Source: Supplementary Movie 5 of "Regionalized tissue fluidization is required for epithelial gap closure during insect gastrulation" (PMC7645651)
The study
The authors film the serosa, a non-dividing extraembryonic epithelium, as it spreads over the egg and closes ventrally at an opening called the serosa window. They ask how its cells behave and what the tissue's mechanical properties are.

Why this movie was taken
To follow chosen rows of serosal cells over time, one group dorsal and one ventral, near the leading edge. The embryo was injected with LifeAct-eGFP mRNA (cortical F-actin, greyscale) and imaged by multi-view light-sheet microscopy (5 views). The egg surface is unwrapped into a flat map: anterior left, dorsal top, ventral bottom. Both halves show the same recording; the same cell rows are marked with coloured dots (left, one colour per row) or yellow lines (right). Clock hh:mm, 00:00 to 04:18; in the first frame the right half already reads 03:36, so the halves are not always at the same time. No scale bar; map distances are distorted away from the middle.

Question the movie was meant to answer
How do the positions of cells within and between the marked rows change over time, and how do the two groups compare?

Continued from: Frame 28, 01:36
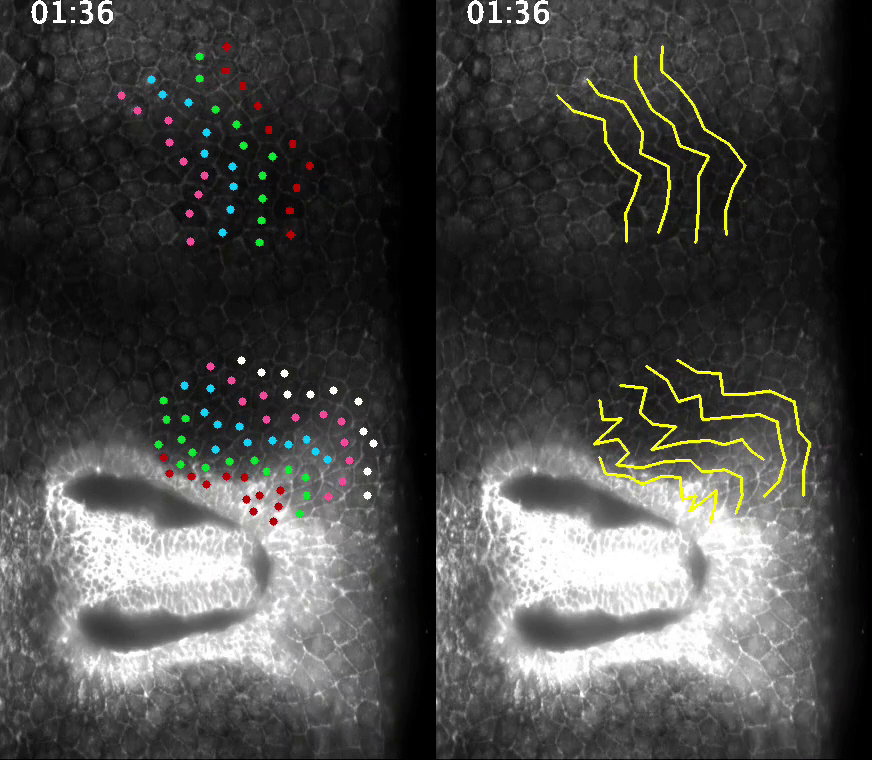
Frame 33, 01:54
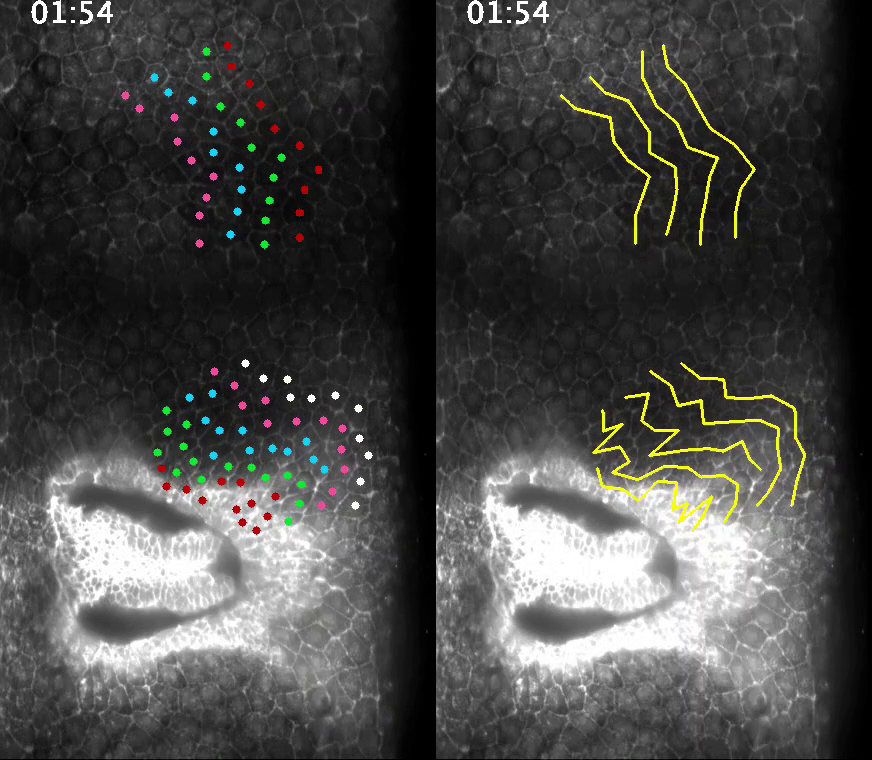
The posterior amniotic fold keeps drawing the serosa over the rudiment: the window shortens by about 15% and narrows by about 10%, while its anterior side again stays nearly fixed. The rudiment's posterior margin recedes at about the same rate as the rim, and at the midline it notches inward further, leaving a grey wedge just inside the rim. Posterior tissue is probably sinking or folding under there, below the mapped layer.

Ventral convergence keeps its gradient: the innermost row shortens about 11% end to end, the next about 6%, and the outer three 2–5%. The compact corner cluster slides anteriorly with the rim faster than the rest of its row, so its first cell now lies alongside its former anterior neighbour, and another mid-row cell drops toward the edge. Farther from the rim, where the serosa is dimmer and its outlines clearer, two pairs of row-mates separate: one in the middle row and one in the row next to the innermost, where a cell of the innermost row lies against the gap. Such slippage and separation strengthen the case for intercalation over bending alone, though which cells share each junction is still inferred mainly from where their centres lie.

Dorsal rows shift posteriorly, lengthen about 3% and keep their order, consistent with continued stretching.

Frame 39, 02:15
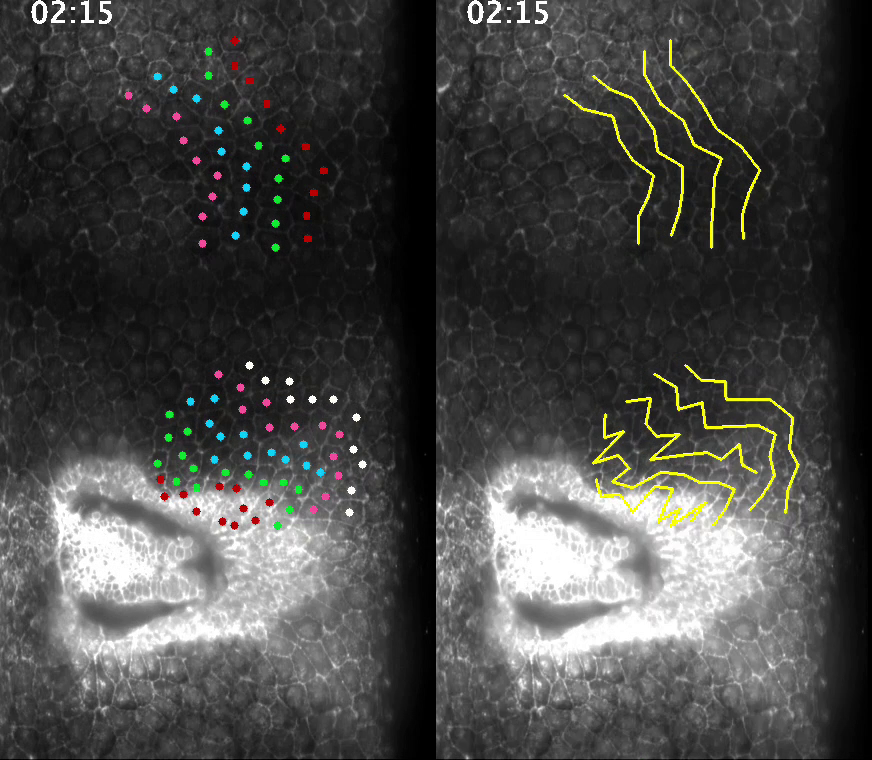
The serosa window keeps closing at a similar pace, shortening and narrowing by roughly 10% each. The posterior rim still travels farthest and the lateral rims pinch inward, while the anterior side barely moves. Behind the posterior rim, a wider fan of LifeAct-rich serosal cells is now crowded and elongated toward the opening. These cells are probably under tension and funnelling into a smaller perimeter.

Ventral shortening remains strongest near the rim: the inner two rows lose roughly 5–10% end to end, the next two 3–4%, and the outermost almost nothing. The leading cell of the corner cluster, previously beside its former anterior neighbour, now lies ahead of it and closer to the edge. This continued slippage favours intercalation. I also count one fewer marked cell at the cluster's rim side; it may have rolled out of the mapped layer, or its track may simply end.

Dorsally, the two anterior rows keep their length while the posterior two gain about 3% and shift farther posteriorly. Row order holds, so mild stretching continues.

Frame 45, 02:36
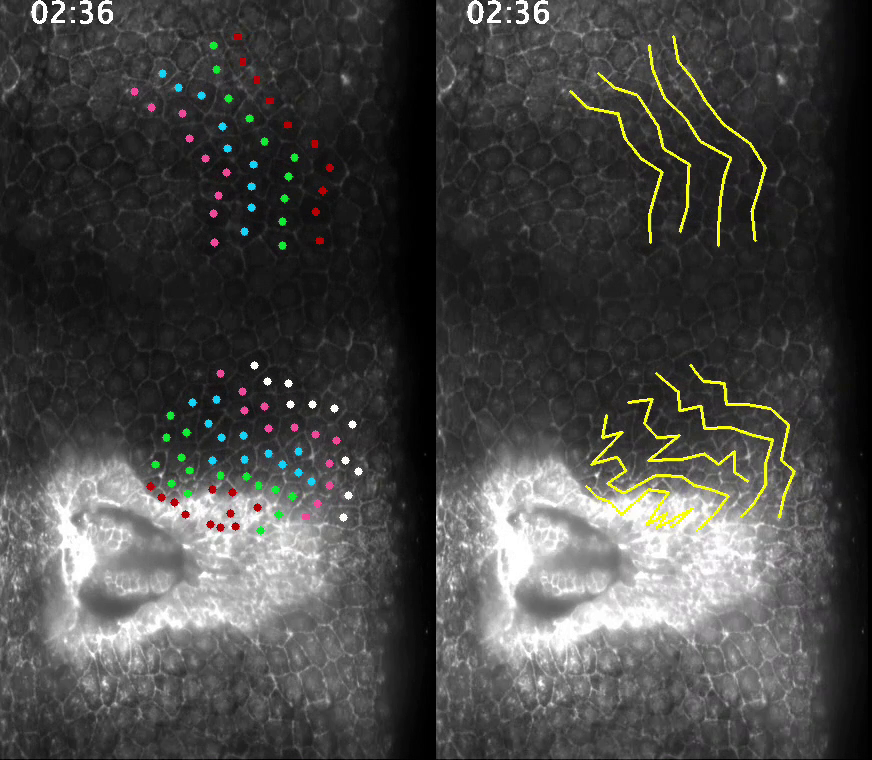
The serosa window shrinks faster, losing roughly a quarter of its length and a sixth of its width. The posterior fold still leads, with thin LifeAct-rich cells and strands stretched toward the opening, consistent with tension across the fold. Beneath it, the rudiment's midline becomes a grey trough that extends anteriorly between two lateral strips of visible cells. The midline is probably sinking out of the mapped layer, perhaps as a mesodermal furrow, although covering by the fold could contribute. Bright tissue remains concentrated at the anterior margin.

The innermost ventral row still shortens about 9% end to end, even though its anterior end now also moves anteriorly, because the corner cluster at its posterior end travels farther. The cluster compacts, and the adjoining cell slips beneath its mid-row neighbour. Rearrangement therefore continues locally, favouring intercalation, though no junction exchange is resolved. The next two rows shorten about 4–6%; the outer two hardly change.

Dorsal rows shift posteriorly in order and lengthen only 0–4%, consistent with mild stretching.

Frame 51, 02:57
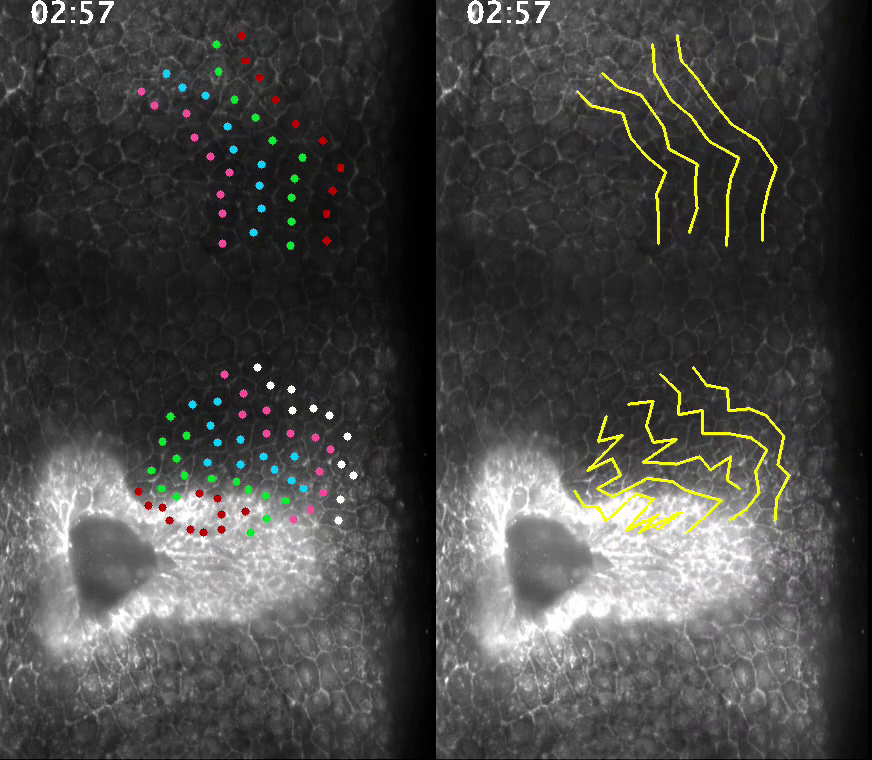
The serosa window now looks like an opening bordered by serosa on all sides, with the rudiment lying deeper. Its two strips of cells and the LifeAct-rich tissue along its anterior edge blur and vanish, mostly between 02:42 and 02:48, leaving a dark triangular gap. The rudiment probably sank below the mapped layer, and so abrupt a change may partly reflect the depth of the projection. In another embryo from this study, imaged by confocal microscopy, two such strips and the cleft between them stay visible almost until the window closes. The earlier midline trough is therefore probably a real cleft, and mesoderm is known to move inward along the ventral rudiment at this time (PMC6794076), but this movie does not identify it. The window shortens by about a quarter and narrows by about a sixth, still mainly from the posterior, while strands now also radiate from its anterior rim, consistent with tension there.

The innermost ventral row nearly keeps its end-to-end length but shears: its rim-side corner cells move anteriorly about one and a half times as far as the cells behind them. Such slippage again favours intercalation. The outer four rows shorten only 2–4%. Dorsal rows drift posteriorly in order, nearly unchanged in length.

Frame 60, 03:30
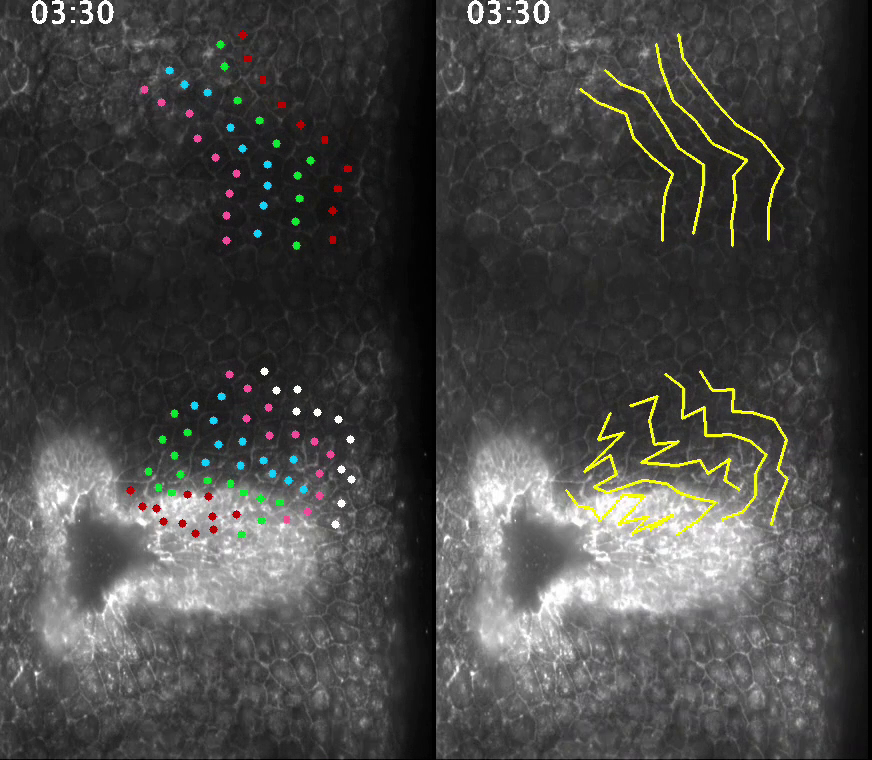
Serosa window closure slows, and its rim no longer closes as a smooth triangle. The anterior side barely moves, the posterior apex advances only slightly, and the flanks bow inward to leave a concave, scalloped opening, mostly after about 03:12. LifeAct-rich cells still crowd and radiate around it. The scallops probably mean that individual rim cells bulge or are pulled unequally, so tension may no longer be evenly shared along the edge, although tissue curving out of the mapped layer could also roughen it.

The ventral serosa shears more than it converges. Cells near the rim move anteriorly while those farthest from it drift posteriorly. The innermost row keeps its length and all its marked cells and moves nearly as a unit, though two cells beside the second row slide slightly farther than their rim-side neighbours. The outer four rows shorten only 1–3%. Rearrangement has therefore slowed, with most zigzags already in place.

Dorsal rows drift slightly posteriorly, with length and order almost unchanged, so stretching there has nearly stopped.

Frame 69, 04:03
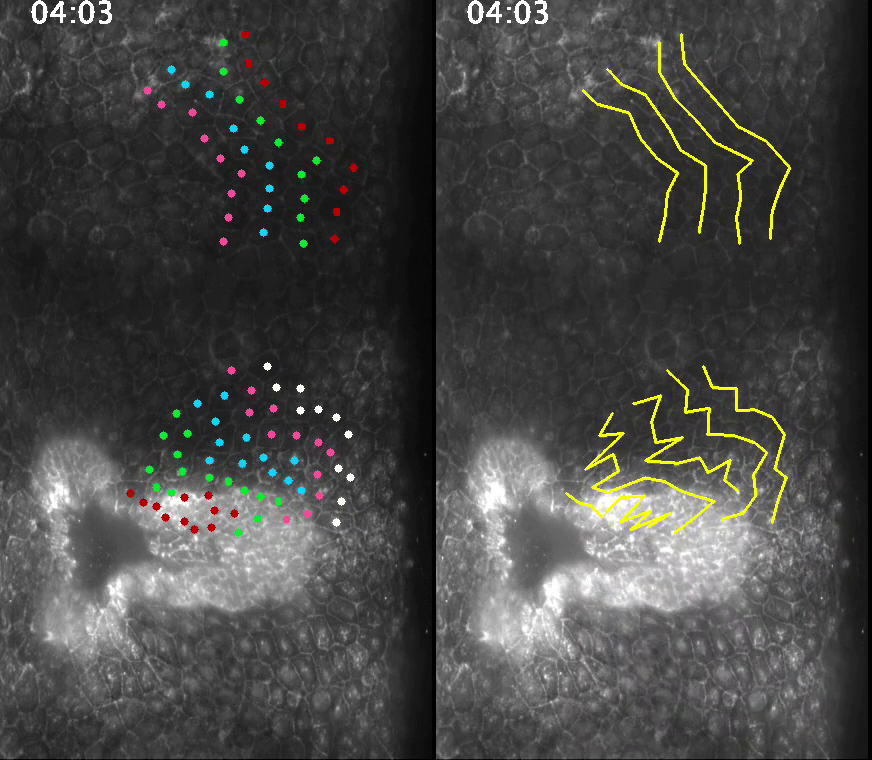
Serosa window closure has almost stalled, and cell rearrangement has slowed with it. Over 33 minutes the posterior apex makes no net advance, and only the flank opposite the marked rows creeps inward, narrowing the scalloped opening by about a tenth; the flank beside the marked rows stays put. The bright LifeAct strands at the apex dim, but only in step with the tissue around them, so general fading of the label explains this at least as well as relaxation or loss of actin.

The ventral rows hold nearly fixed lengths: the second from the rim shortens about 3%, and the others change by 1–2%, no more than tracking error. The innermost row keeps all its marked cells, and its corner cluster flattens slightly as rim-side cells shift away from the opening. No cell clearly slips past a neighbour, so the earlier zigzags persist rather than springing back. Lasting neighbour exchange would do this, but sustained tension could also hold the cells there.

Dorsal rows drift slightly posteriorly in order, so stretching has also nearly stopped. Why closure pauses is unclear; the remaining rim may have reached a force balance, or the injected, imaged embryo may be slowing.

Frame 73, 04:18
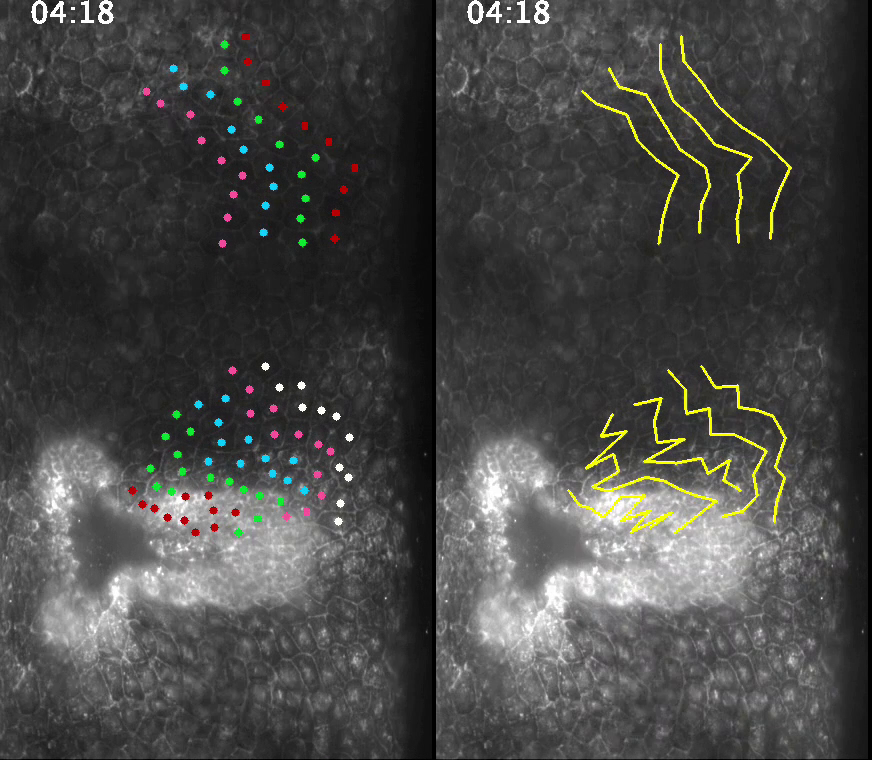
The serosa has almost stopped moving, with its window still open. Over 15 minutes the posterior apex and flanks of the opening barely shift, and marked cells in both groups move no more than tracking error. All eleven marked cells in the innermost ventral row remain. LifeAct signal along the anterior rim is nearly unchanged, so the rim shows no clear gain or loss of actin as movement stops.

Across the recording, the dorsal rows spread apart along the anterior–posterior axis and lengthened by a few percent anteriorly to about 40% posteriorly, keeping their order, as expected for flattening cells that retain their neighbours. The ventral rows first stretched, then converged and zigzagged, most strongly at the rim. Judged from the positions of cell centres since 00:45, about 40% of neighbour contacts were lost in the four ventral rows nearest the rim, including five between row-mates, against about a tenth dorsally and none between row-mates. The ventral serosa therefore probably yielded like a fluid, its cells intercalating or leaving the edge so the perimeter could shrink, while the dorsal serosa behaved more like a stretched solid. Junctions in the bright rim tissue stay too crowded to confirm each exchange, and lasting zigzags alone do not prove flow, because tension may still hold them.

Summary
The non-dividing serosa covers the egg by flattening its cells and, ventrally, by reorganising cells around a shrinking opening. From 00:00 to 00:45 both marked groups moved posteriorly and the serosa stretched: dorsal rows separated and ventral rows lengthened. The rudiment condensed and folded inward posteriorly, and by 01:00 amniotic folds encircled most of it. From about 00:51 the ventral serosa turned round this rim and switched to convergence. Its posterior cells turned anteriorly with the rim, the inner rows first by 00:51 and most rows by 01:00. Between 01:21 and 02:36 the posterior fold led closure while the innermost ventral row compacted into a cluster. LifeAct-rich cells stretched toward the opening, probably under tension. The rudiment left the mapped layer by 02:57. Closure slowed from about 03:15 and almost stalled by 04:18, with the window open. The ventral serosa probably yielded like a fluid under rim tension, while dorsal serosa stretched more like a solid.

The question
The movie clearly shows how positions change (compare 00:00, 00:45, 01:21 and 04:18). Dorsal rows roughly doubled their spacing, mostly by 01:06, and lengthened from a few percent anteriorly to nearly 40% posteriorly, keeping their order. Ventral rows first lengthened, then shortened and lost their order along the row. The innermost fell to about half its 00:45 length and a third below its starting length; the outermost ended near its original length. Ventral rows stayed largely nested, so disorder was mainly within rows. Judged from cell centres, about 40% of neighbour contacts in the four ventral rows nearest the rim were lost after 00:45, including five between row-mates, against about a tenth dorsally and none between row-mates. That favours ventral intercalation, though crowded rim junctions prevent confirming each exchange. The movie measured neither tension nor material properties, and map distortion limits exact comparison.

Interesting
First, the ventral serosa stretched before converging, switching at about 00:51–01:06, and nearest the rim first, as the rim turned anteriorly. Rearrangement may need a tension threshold or a rim signal. The timing is well supported, the cause is a guess. Laser cuts before and after the switch, with junction tracking, would test it.

Second, closure was lopsided: the posterior rim advanced while the LifeAct-rich anterior margin barely moved, although grooves beside the head lobes began separately at about 00:51–01:00. Another embryo of the study, with tracked nuclei, also closed far anteriorly, so this is probably normal. The anterior margin may be anchored or hold a balancing tension. Brightness could also reflect overlapping tissue. Comparing recoil at each margin, with a myosin reporter, would distinguish these.

Third, closure stalled from about 03:15–03:30 as the rim became scalloped. In the study's confocal movie of a LifeAct transgenic embryo, a window at a similar stage closed in a little over an hour, whereas a second mRNA-injected embryo also ended with its window open. Injection or imaging may therefore have slowed closure, though uneven rim tension could also leave forces balanced. The stall is clear, its meaning uncertain. Gentler imaging of more embryos, and cutting the rim during the stall, would test this.

